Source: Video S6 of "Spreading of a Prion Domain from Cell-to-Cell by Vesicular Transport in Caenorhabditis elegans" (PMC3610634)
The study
The authors express NM, the prion domain of the cytosolic yeast protein Sup35, in the nematode Caenorhabditis elegans, fused to fluorescent tags and driven in chosen tissues. They ask how it behaves in the cells that make it and whether it affects other tissues. R2E2 is a version of NM with extra oligopeptide repeats, which makes it more prone to aggregate.

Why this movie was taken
Most of the work uses expression in body wall muscle; here R2E2 tagged with red fluorescent protein is expressed in intestinal cells instead (R2E2i::RFP). The caption also once says R2E2m (muscle), apparently a slip. Live worms were mounted on agarose pads, immobilised with levamisole and filmed on a Zeiss LSM 510 confocal microscope. There is one panel, shown in greyscale; the signal is taken to be RFP, marking where the R2E2 protein is. 99 frames were taken at 0.5 frames per second (one every 2 s, about 3.3 min in all). No scale bar or clock is given.

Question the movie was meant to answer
How is the RFP-tagged protein distributed in the intestinal cells, and does that distribution change over time, or not?

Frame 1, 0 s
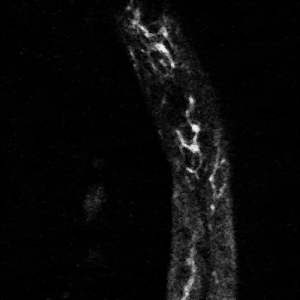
The intestine of *C. elegans* is a tube of 20 large epithelial cells, mostly arranged in pairs around a central lumen. These cells absorb food, store fat, make yolk and carry an extensive endosomal and lysosomal system. Here they also make R2E2::RFP, a foreign, aggregation-prone protein with no targeting signal mentioned, so it would be expected to start out in the cytosol. The movie tests whether it stays there, sits in fixed aggregates, or enters compartments that move and remodel.

At the start, the protein already occupies two states. A weak, diffuse pool fills the cells. It is about twice as strong in the posterior half (the head end is my assumption), where a darker strip between two bands is probably the lumen. Rounded areas hold much less of it, including a large one beside the mid-gut tubules; these may be nuclei or large organelles. Much brighter RFP lies in thin, branching tubules that meet at swollen nodes, with one winding strand along the gut.

Simple aggregates would more readily appear as compact foci, so this network suggests protein in or on tubular membranes. In worm muscle, R2E2 was placed mainly in lysosomes, with late endosomes and autophagosomes, in unusually elongated vesicles (PMC7464663). The same compartment is likely here but unlabelled. RFPs often survive in acidic lysosomes, so the signal could include tag left after the prion domain is degraded. Fibrous aggregates remain possible; branching, fusion or flow would favour membranes.

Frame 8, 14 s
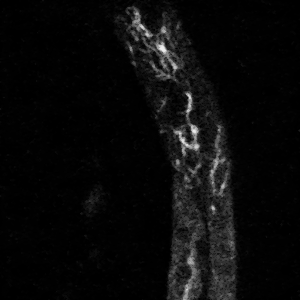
The intestinal cells are remodelling the R2E2::RFP compartment within seconds, while its main nodes stay in place. In the mid-gut network, the open U of tubules is bridged by a faint strand at about 2 s and looks like a closed ring by about 12 to 14 s. By 10 s a thin side branch reaches from this ring toward the gut edge. From about 10 s a fine strand also spans the gap between the anterior cluster and the winding tubule above the ring; it is clearest at 12 s and still faintly present at 14 s, so the two parts are in contact, or nearly so, for several seconds.

Thin processes reaching out from anchored nodes favour flexible, membrane-bound tubules over rigid fibrous aggregates. Motors pulling membrane along microtubules would be a likely driver, and dynamic networks of tubular lysosomes are known in the *C. elegans* gut (PMC10501908), but neither is labelled here and fusion is unproven. The diffuse pool and the long posterior strand barely change, so the worm's movement does not explain the remodelling.

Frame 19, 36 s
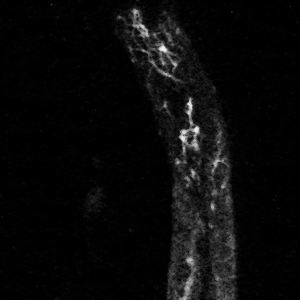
The R2E2::RFP network strengthens, then loses, the link between two of its parts. The strand already present from the anterior network thickens between 18 and 24 s and reaches, or nearly reaches, the tip of the winding tubule above the ring. It thins by 28 s and is gone by about 32 s, so the contact lasts roughly 20 s. As it goes, the tubule straightens, shortens slightly and gathers into a spindle-shaped swelling on a thin neck by 32 to 36 s. The ring below draws in from a tall loop to a compact, knotted one. Meanwhile the anterior branches, including the strand that made the link, resolve into one long, smooth strand.

Swelling after a lost link resembles a membrane tubule relaxing as tension falls and its contents redistribute, and is harder to explain with a stiff fibril. Fission is unproven, since the strand could have left focus. A contact held this long fits a shared cytoskeletal track or a thin membrane connection better than chance crossing. The loop across the gut also dims, possibly from focus, while the diffuse pool changes little.

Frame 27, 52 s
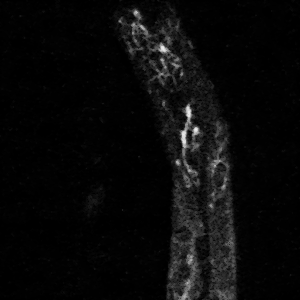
The intestinal cells redistribute R2E2::RFP within the mid-gut ring and draw part of it into a long tubule. By 44 s one side of the ring has lost about a third of its signal while the other has become brighter. At 52 s that bright side is nearly straight, running from the spindle-shaped tip to a forked end beside the probable lumen, and the opposite node keeps only faint links to it. Membrane flowing into a tubule under tension would explain this better than a stiff fibre, but fission is unproven and a tilt out of focus could mimic the dimming.

The anterior compartment reorganises too: its long strand shortens and bends by 42 s, joins a small mesh, then gives way to short, crossing branches by 52 s. The bright node above it stays put, probably anchored. A compact spot at the gut edge beside the forked end has become bright and also stays still.

Across the gut, the dimmed loop again outlines an oval, so its earlier fading was reversible. The space inside is about as bright as the surrounding cytosol, so this is more likely a loop of tubules than the rim of an organelle that excludes the protein.

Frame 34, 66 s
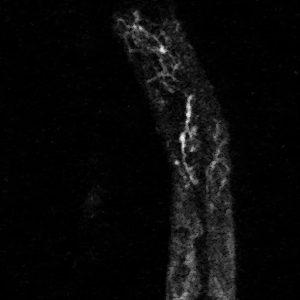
The mid-gut R2E2::RFP tubule grows back toward the anterior network, apparently using material stored in its swollen tip. At 54 to 56 s the spindle-shaped end puts out two fine, short processes. By 60 s one prevails, and it lengthens through 66 s as the swelling thins into an even rod. A reservoir drawn out behind a leading tip, the reverse of the earlier swelling, fits membrane pulled by a motor or growing microtubule better than a stiff fibre. The new tip nears the anterior branches, but no clear link forms.

The ring stays lopsided. Faint arms from the opposite node outline it again at about 56 to 62 s, but they hold only about half the signal of the straight side, so the protein has not returned there. A persistent thin connection, or one arm lying out of focus, would both look like this.

Around its anchored node, the anterior network keeps exchanging branches, and by 66 s a continuous strand joins that node to the more anterior cluster.

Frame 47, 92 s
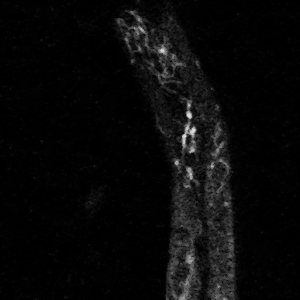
The intestinal cells now divide the long mid-gut R2E2::RFP tubule into unequal parts. Until about 74 s it runs unbroken to its forked end; its middle thins abruptly between 74 and 78 s, leaving a short, bright posterior piece and a compact ring. A faint thread still seems to span the gap at 92 s, so this looks more like constriction and drainage than proven fission. The ring's opposite node brightens from 74 s and its closing arm is clearly brighter by 80 to 84 s, so protein probably flows back there, and it does so just after the tubule narrows.

The anterior rod gathers into beads joined by thin necks, clearest at 92 s. Such pearling is known in fluid membrane tubules when tension or internal volume changes, and is hard to explain with a solid fibre.

Near 88 s the anterior network arches a fine strand to, or almost to, the rod's tip, then it falls short again. A second approach to the place where the earlier link ran strengthens the case for a shared track. Around its fixed node, that network trades its long strand for a finer mesh.

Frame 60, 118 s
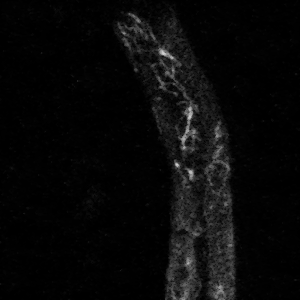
The intestinal cells now hold the mid-gut R2E2::RFP tubule in longer contact with the anterior network, and its beads smooth out. A fine strand arches to the tubule's tip by about 98 s, is faint and patchy at 104 to 106 s, then strengthens and appears continuous at 118 s. Renewed contact at the same spot makes chance crossing less likely, though a shared lumen is unproven.

The beads merge into an even rod by 110 s, so the pearling was reversible, as expected of a fluid membrane tubule whose tension or volume shifts. By 118 s the rod is dimmer and broader at its anterior end, with short side processes. Protein may be draining into the network, but focus or bleaching could contribute: the far-posterior strand also fades.

The anterior node stays anchored while drawing out a thick branch from about 100 s. The posterior piece remains separate, and its thread is no longer visible after about 104 s, which strengthens the case for fission without proving it. On the other side of the rod, fine strands now trace the gut-edge side of the large area that has held little protein since the start. Across the gut, the tubules close almost completely into an oval loop, around cytosol that still holds the diffuse pool.

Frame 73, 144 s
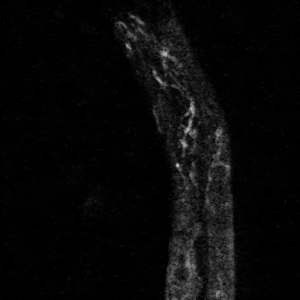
The intestinal cells keep the mid-gut R2E2::RFP tubule in near-continuous contact with the anterior network while reshaping both. A link is visible at 122 to 126 s, thins to a faint strand around 130 to 136 s, then strengthens into a single smooth arch by 144 s. This persistence favours a lasting tether or thin membrane connection over repeated chance encounters.

Meanwhile the even rod sprouts stubby side branches by 132 s, and its posterior ring opens wide, stays closed through 136 s, then narrows to a node by 144 s as the rod straightens. Such reshaping of a ring again suits a flexible tubule better than a rigid fibre. The anterior mesh simplifies around its fixed node, and one branch toward the gut edge thickens, probably by taking up neighbouring material.

The detached posterior piece thins and dims from 140 s, through dispersal or loss of focus, while the spot beside it at the gut edge keeps its brightness. Across the gut, the closed outline at 132 s becomes an elongated, open arch, as a flexible loop of tubules could do, although a different optical slice would look similar.

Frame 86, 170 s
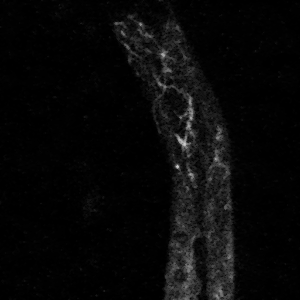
The intestinal cells keep the mid-gut R2E2::RFP rod tethered to the anterior network and add a second connection. The arch to the gut-edge-side anterior branch holds through 154 s. At 156 s that branch ends just short of the rod, while straight strands from near the fixed node point toward it; by 158 s the arch is largely back, with those strands still beside it. The gap is therefore brief, and the two routes coexist more than they replace each other. This suits flexible tubules sharing several tracks, although overlap within the optical section could mimic it. By 162 s a long strand along the gut edge also extends the branch toward the anterior cluster.

The rod's posterior end opens into a thickening V, and at 160 to 162 s a thin strand runs from it to the detached posterior piece, so the two rejoin, or overlap, for a few seconds before the strand fades. Fusion is unproven, but reconnection after more than a minute suits tubules that can join and part. The posterior piece then brightens again by 168 s.

By about 168 s a thin strand along the gut edge meets the arch, so tubules nearly encircle the protein-poor region, with one side branch of the rod pointing into it. They may be draped around a nucleus or another large organelle, which is unlabelled here. Across the gut, the arch loses definition, then returns in the same place.

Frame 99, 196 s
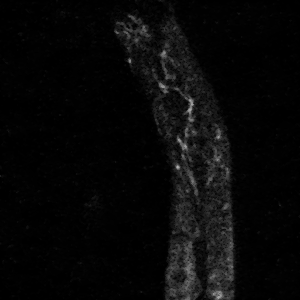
The intestinal cells extend the R2E2::RFP network posteriorly again while keeping its anterior tether. The arch to the anterior branch persists throughout, now the longest-lasting contact. Behind it, the rod thins and fades near its posterior end, its side branch shortens, and the V narrows. From about 180 s the once-separate posterior piece lengthens beside the probable lumen, and a fine strand between it and the V comes and goes. By 192 and again at 196 s the two form one long, smooth line, a second apparent rejoining after the brief one near 162 s. Protein may be flowing into this tubule, as in the earlier drawing-out, though a strand rising into focus would look similar.

The fixed node sends a strand to, or almost to, the arch by 192 s, and its tip bends aside by 196 s. The anterior cluster curls into small loops, losing its gut-edge strand but leaving a compact spot.

Across the gut, the arch breaks into short strands by 188 s and is only partly outlined after that, as expected of tubules shifting through the optical section. The diffuse pool persists at nearly its starting level, so R2E2 occupies a stable diffuse state alongside a tubular one that remodels within seconds.

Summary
The intestinal cells hold R2E2::RFP in two states: a dim diffuse pool, probably cytosolic, and a bright network of tubules that remodels within seconds around a few fixed nodes. Head direction is not marked, so "anterior" is my assumption.

The mid-gut ring closes by about 14 s, becomes lopsided from 44 s as one side dims, then recovers partly by 80 s. Its winding tubule gathers into a spindle-shaped swelling (32–36 s), then draws out into a rod (54–66 s). The rod beads by 92 s and smooths by 110 s. A posterior piece separates at 74–78 s, appears to rejoin briefly at 160–162 s and again at 192–196 s; fission and fusion are unproven. A fine strand links the tubule to the anterior network from about 10 to 28 s, is absent until a near-contact at 88 s, then persists from about 98 s to the end with faint spells and a short break near 156 s.

Swelling, beading and regrowth suit fluid membrane tubules, probably moved by motors or microtubules, better than stiff fibres. Neither membrane nor tracks are labelled. In muscle, R2E2 was found mainly in lysosomes, in unusually elongated vesicles (PMC7464663), and a companion movie shows similar branching tubules there. The brightest network signal falls by about half while the diffuse level hardly changes. Focal drift, redistribution, or bleaching of a confined pool that is not replenished could each explain this.

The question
R2E2::RFP is unevenly distributed in the intestinal cells: diffuse throughout, except in rounded protein-poor areas, and concentrated in branching tubules, nodes and spots. The tubular distribution changes continuously; the diffuse pool changes little, and some nodes stay put.

The movie answers the distribution question clearly and the change over time mostly clearly. The best evidence is the ring and spindle at 36 s, the beads at 92 s, the arch at 144 s and the arch with a posterior strand at 196 s. These changes happen while the gut outline barely moves, so worm movement cannot explain them.

The movie does not identify the compartment, show whether the prion domain remains intact, or test transfer to other tissues; one faint, stationary, fading patch outside the gut is unidentified. Single-plane imaging leaves individual fission and fusion events uncertain.

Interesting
1. *The anterior network and rod meet again at one place (10–28 s, near 88 s, and from 98 s).* They may share a microtubule track, a contact site or a thin continuous membrane. I am fairly sure of the recurrence, but unsure of continuity. Fast volumetric imaging with labelled microtubules, plus photoactivating protein on one side, would test this.

2. *The rod beads and smooths (92–110 s).* This could reflect changing membrane tension or luminal volume. I am fairly confident of the shape change, but not its cause. Co-imaging lysosomal membrane and luminal markers, with osmotic or motor perturbation, would test it.

3. *The tubules border a rounded area that holds little protein from the first frame to the last.* It has roughly half the diffuse signal of its surroundings or less, and by 168–170 s tubules nearly encircle it. A nucleus or another large organelle could exclude the protein and guide the tubules. I am confident of the area, but not its identity. A nuclear marker with z-stacks would test it.

4. *Diffuse signal is about twice as strong posteriorly, where bright tubules are sparser.* Neighbouring cells may differ in expression or in how much protein they sequester. A transverse edge in the posterior gut, visible from the start, may be a cell border, but it begins as the rim of a dark rounded body. My confidence is low, because depth and focus could cause the difference. Full z-stacks with a cell-border marker and a control fluorescent protein would test it, and autophagy mutants would test sequestration.

